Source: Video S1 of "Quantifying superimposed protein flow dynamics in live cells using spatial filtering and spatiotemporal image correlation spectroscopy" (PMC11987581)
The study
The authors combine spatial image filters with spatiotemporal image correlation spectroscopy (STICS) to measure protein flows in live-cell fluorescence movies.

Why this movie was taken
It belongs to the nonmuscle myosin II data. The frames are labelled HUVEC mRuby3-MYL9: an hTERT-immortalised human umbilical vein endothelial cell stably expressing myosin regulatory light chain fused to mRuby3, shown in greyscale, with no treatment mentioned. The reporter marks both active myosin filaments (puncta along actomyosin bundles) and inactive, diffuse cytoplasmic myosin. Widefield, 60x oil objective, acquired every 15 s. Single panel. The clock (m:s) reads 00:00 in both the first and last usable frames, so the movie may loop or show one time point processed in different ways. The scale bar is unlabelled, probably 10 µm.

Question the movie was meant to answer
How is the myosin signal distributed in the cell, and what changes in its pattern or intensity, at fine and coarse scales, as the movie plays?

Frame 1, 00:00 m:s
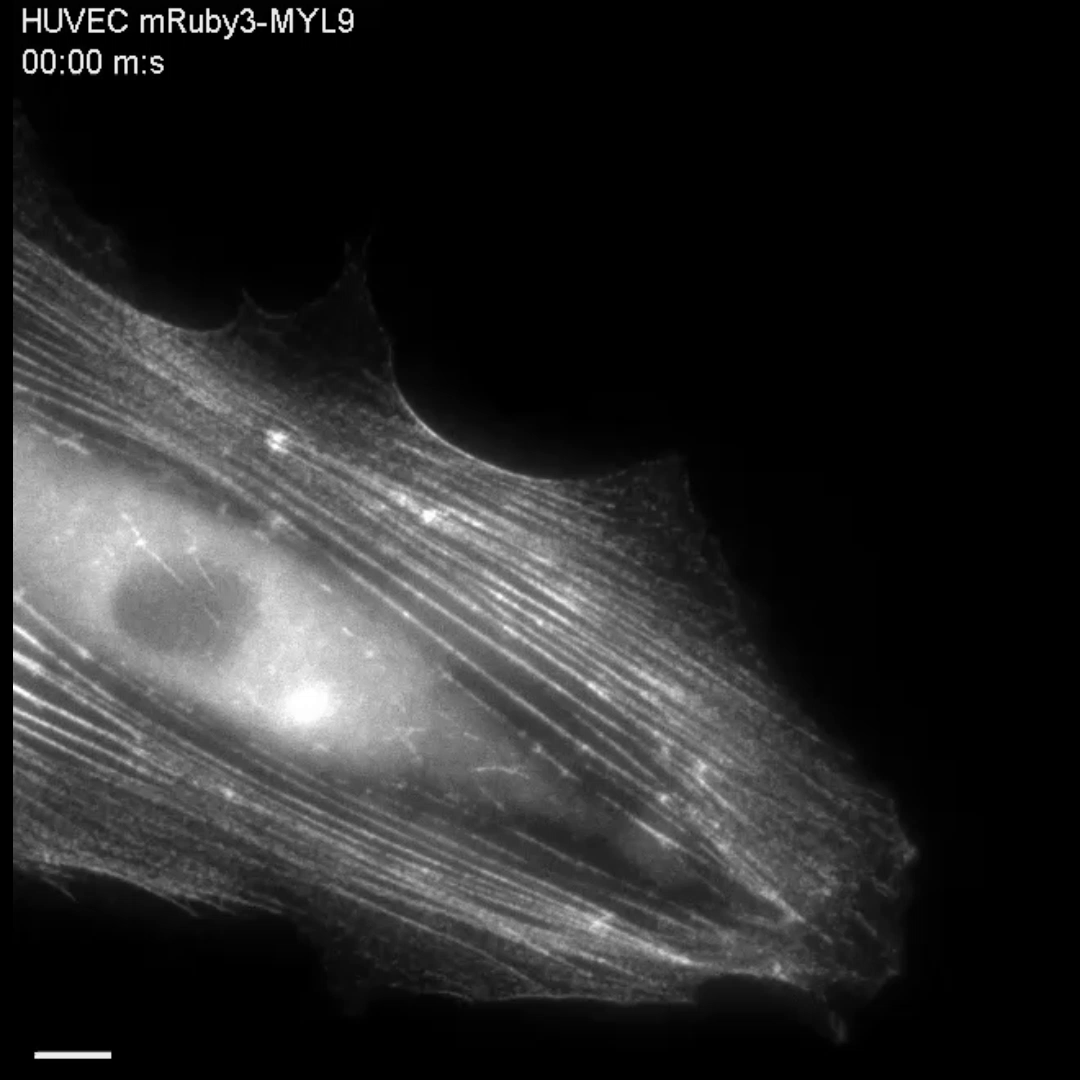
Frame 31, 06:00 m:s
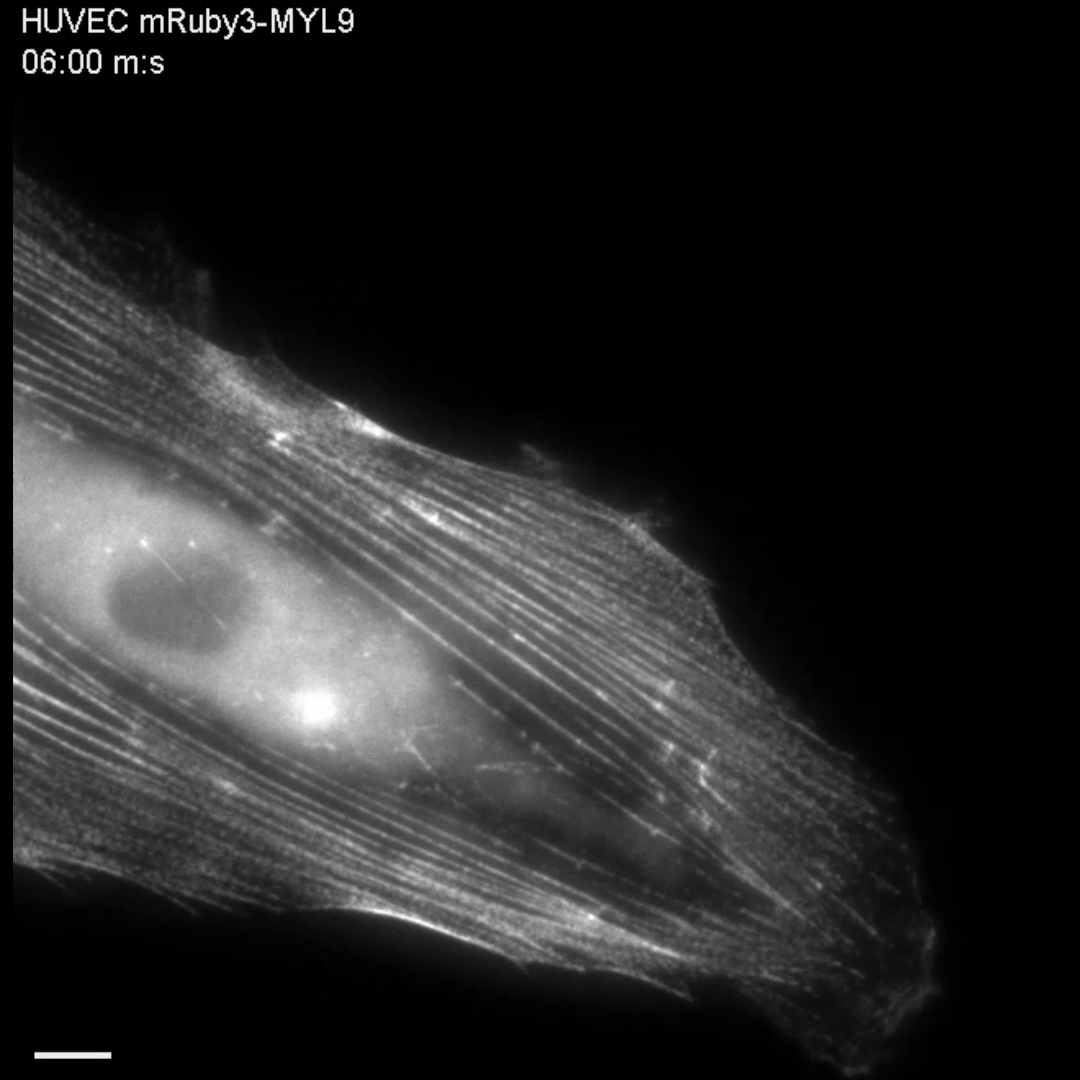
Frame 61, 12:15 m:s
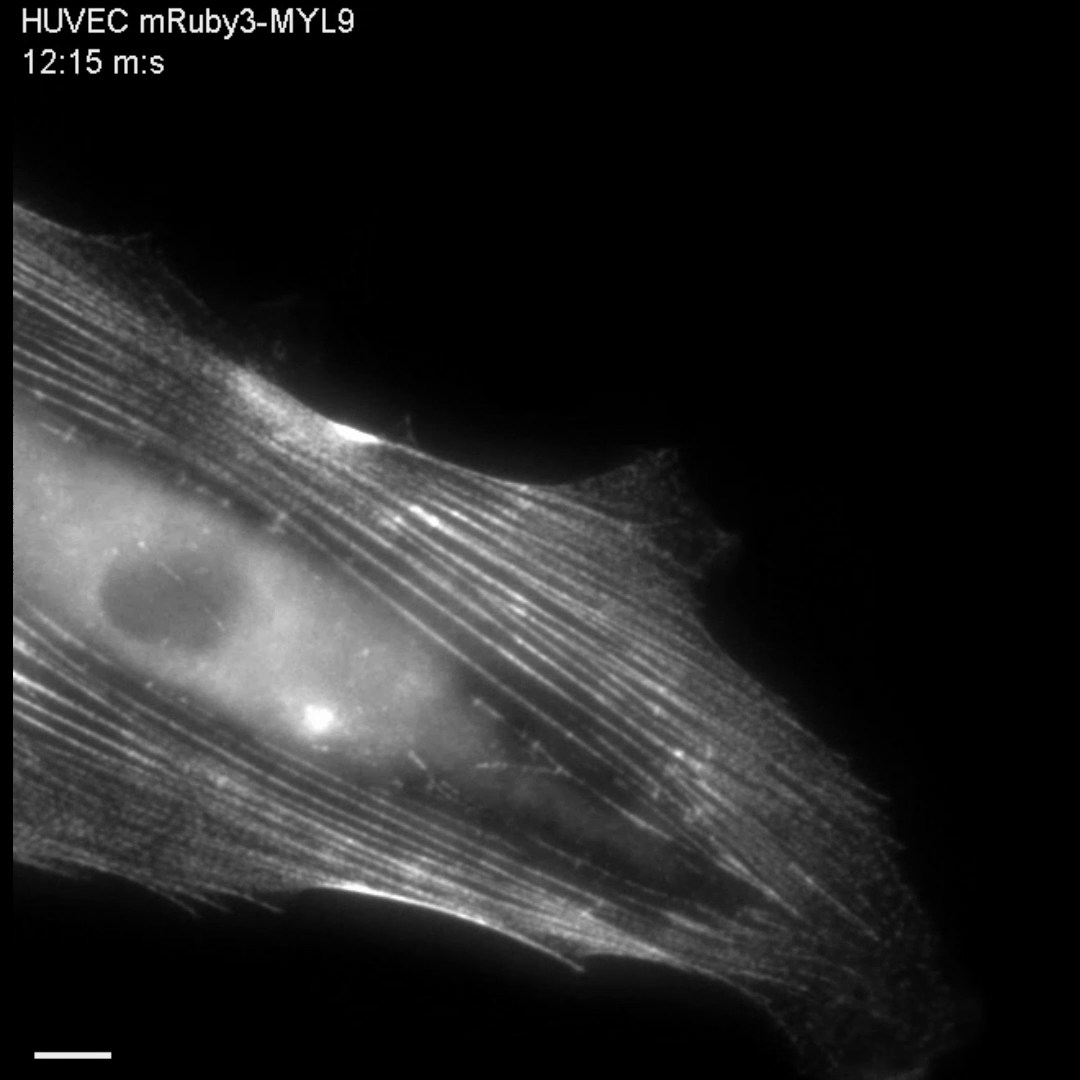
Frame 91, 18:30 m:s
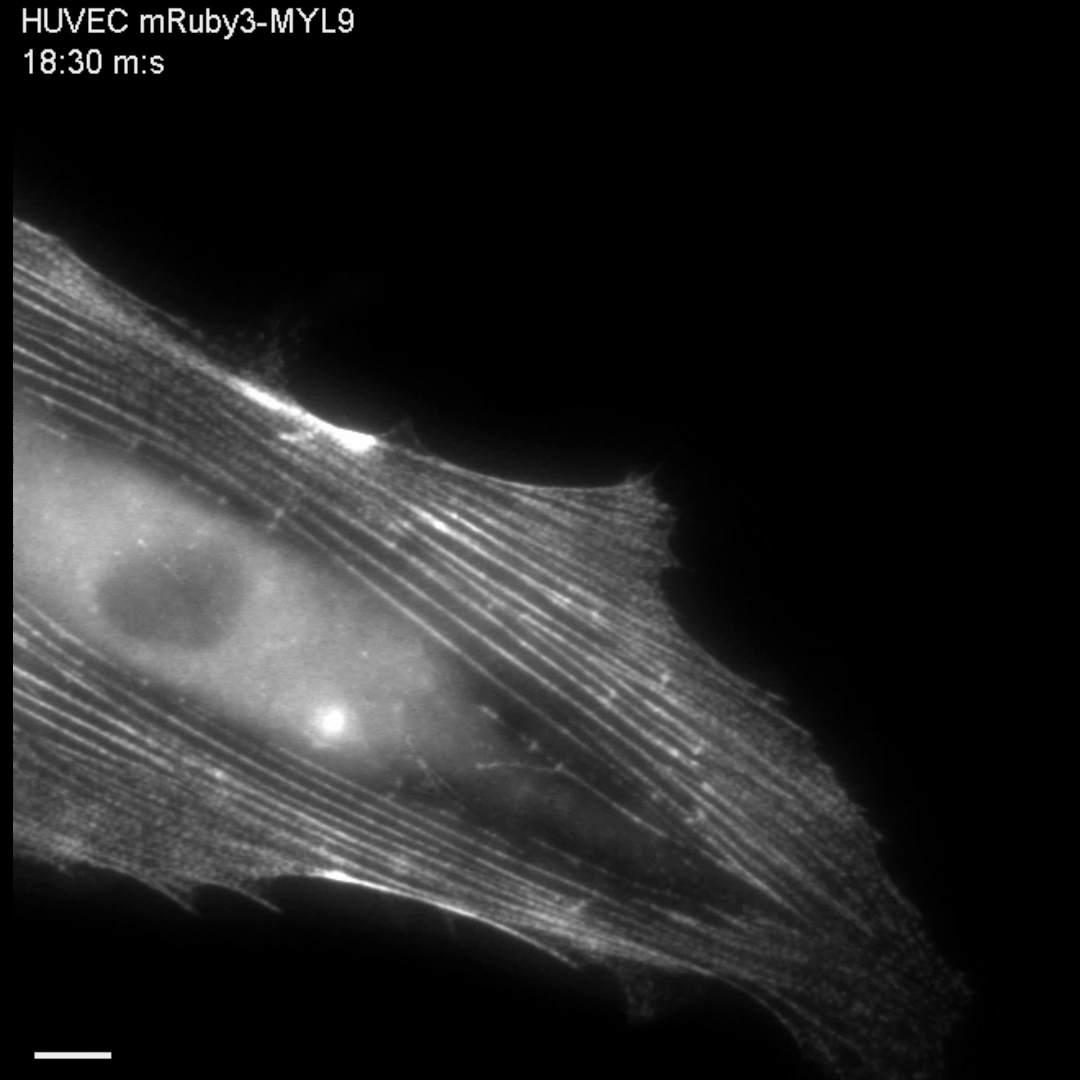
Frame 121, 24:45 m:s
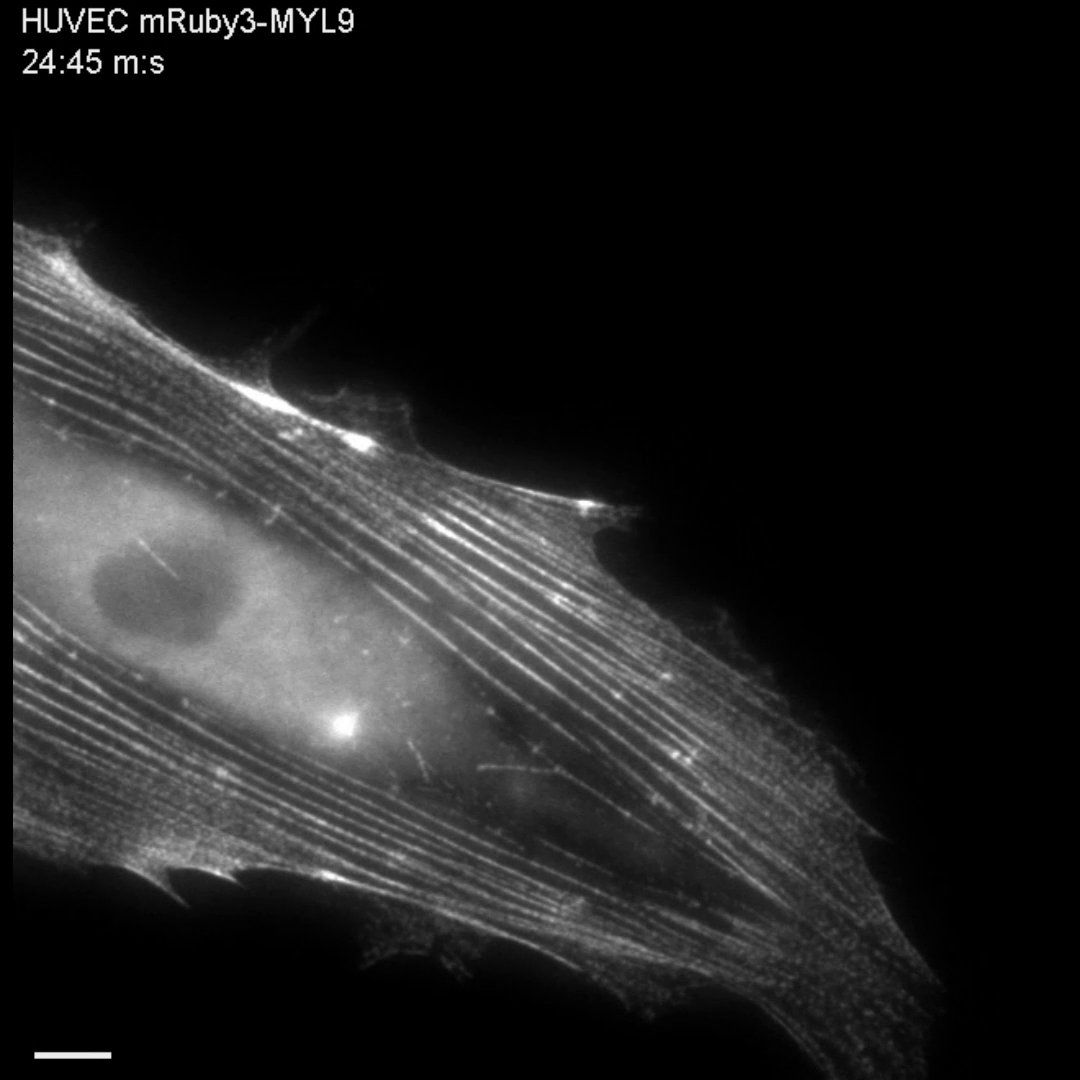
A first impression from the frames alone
The nucleus slides past a myosin strand whose bright end hardly moves for 49 minutes. At the start the strand crosses the upper rear rim of the nucleus. By the end it lies nearer the nuclear centre. In the fixed close-ups its bright rear end keeps almost the same place, while the nucleus shifts rearward and toward the upper flank by several micrometres (2–4 µm in the earlier note, perhaps more on the contact sheets). The strand also runs at a steeper angle than the flanking bundles. It is therefore not simply carried by the nuclear envelope. It is probably held by the cortex or a basal adhesion, with the nucleus moving above or below it. A fixed end would also give an internal landmark showing that nuclear and bundle movement is not stage drift. The notes mention the strand fading and returning, but not its fixed position.

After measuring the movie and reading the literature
Nucleus slides past a nearly fixed myosin strand
In one endothelial cell, the dark oval taken as the nucleus travels about 6 micrometres in 50 minutes while the bright end of a thin myosin strand crossing it shifts only about 1 micrometre, so nucleus and strand are not moving together.

Limits first. Strand height, adhesion and fixity to the glass could not be tested in this single-plane, software-registered movie. Everything below is one strand followed for 49 minutes and a second for 21, in one cell.

A thin line of myosin crosses the dark oval taken as the nucleus. The first reader said its bright rear end hardly moves while the nucleus slides past. Tracking confirms this and makes the slip larger. The end shifts 1.05 um and the nucleus 6.2 um, roughly opposite ways. In the first 30 minutes the contrast is sharper, 0.2 against 4.2 um; afterwards the strand end moves 0.84 um. The vector between them changes by 7.4 um, which whole-frame drift or registration cannot create. The nuclear rim passes over the bright end at about 26 minutes. The punctum is continuous, so both refutation tests in the note fail. A second strand end moved 0.46 um while the nucleus moved 2.3 um, then faded. The strand does run more steeply than the flanks.

The strand is not a rigid landmark. Its front tip recedes about 1.4 um, so the bright part shortens by roughly 2 um. A collinear front piece fades by 20 minutes, and a rear tail runs into the punctum in the first five. The strand end moves in the same direction as the upper flank, at about half its size, while the lower flank moves about 4 um inward. It cannot by itself exclude stage drift; the relative motion can.

That the nucleus does not carry the strand is seen. That the strand lies beneath it is inferred: its width, 0.64-0.75 um, is no greater than that of the flank bundles at six times, but there was no out-of-focus fibre to calibrate this. Anchorage by an adhesion, and the force moving the nucleus, are untested.

The paper analyses only a box at the cell edge and shows the nucleus in one still. None of five other movies opened shows a nucleus, so repetition is untestable.

The behaviour is known in kind. Nearly immobile cortical stress fibres form mostly under moving nuclei in U2OS cells, and moving fibroblast nuclei do not bind immobile ventral stress fibres. What is left is a measured slip in one endothelial cell. The shaft also brightens while the flanks do not, but most of that rise precedes the rim's passage, so a causal link to the nucleus is weak.

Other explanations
1. Apical cap or dorsal fibre above the nucleus: 16%. For: cap fibres cross nuclei in projection, and height was not measured. Against: as sharp as flank bundles at six times; such cables are reported as coupled to the nucleus and would be expected to move with it.
2. Rod inside the nucleus or in an envelope groove: 3%. Against: punctum and rear tail begin outside the outline, and the rim passes over the punctum without displacing it.
3. Successive strands at one place: 5%. For: shaft signal falls to about half near 9 min and returns, so its myosin exchanges. Against: the punctum never vanishes, largest step 1.3 px.
4. Drift, registration or focus artefact: 3%. Against: whole-frame shifts cannot change nucleus-to-strand distance; strand width varies only 0.64-0.75 um without a steady trend; nuclear edge gradient likewise has no trend. Almost no shaft pixels are saturated.
5. The dark oval is not the nucleus: 3%. No DNA label; its size (about 20 x 13 um), steady shape and place fit a nucleus.

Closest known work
PMC7877910 (eLife 2021; opened, passages), nearest: thin myosin-positive 'cortical stress fibres' in the ventral cortex, about 80% assembling under the moving nucleus in U2OS cells (101 fibres, 19 cells), adhesions at both ends, photoactivated marks nearly immobile, half-life about 25 min but variable. Same: thin, nearly immobile myosin fibre and moving nucleus. Differs: U2OS, TIRF, adhesion label. Left as new: only the slip measured on one strand (7.4 um in 49 min) in an endothelial cell; I did not see such a measurement in the passages read.
PMC9120458 (Nat Commun 2022; opened, passages): nuclei of wound-edge fibroblasts bind moving dorsal cables, not immobile ventral stress fibres, which ER shields. Same: nucleus passes fixed ventral fibres. Differs: fibroblasts, LPA, actin label.
PMC8043254 (abstract only): dorsal cables drive nuclear positioning. Background.

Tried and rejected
Threshold segmentation of the nucleus leaked; a free radial-edge ellipse was captured by flank bundles after about 40 min; a first script gave no output. The contour fit of a check replaced these. The second punctum's track is invalid after about 25 min. The perinuclear spot is near saturation early and its track jumps, so it was not used. Flank shifts are poorly constrained along the bundles. My earlier statement that the shaft's other end holds its place was too strong: the tip recedes about 1.4 um. My earlier strand and flank widths came from different methods; a check replaces them.

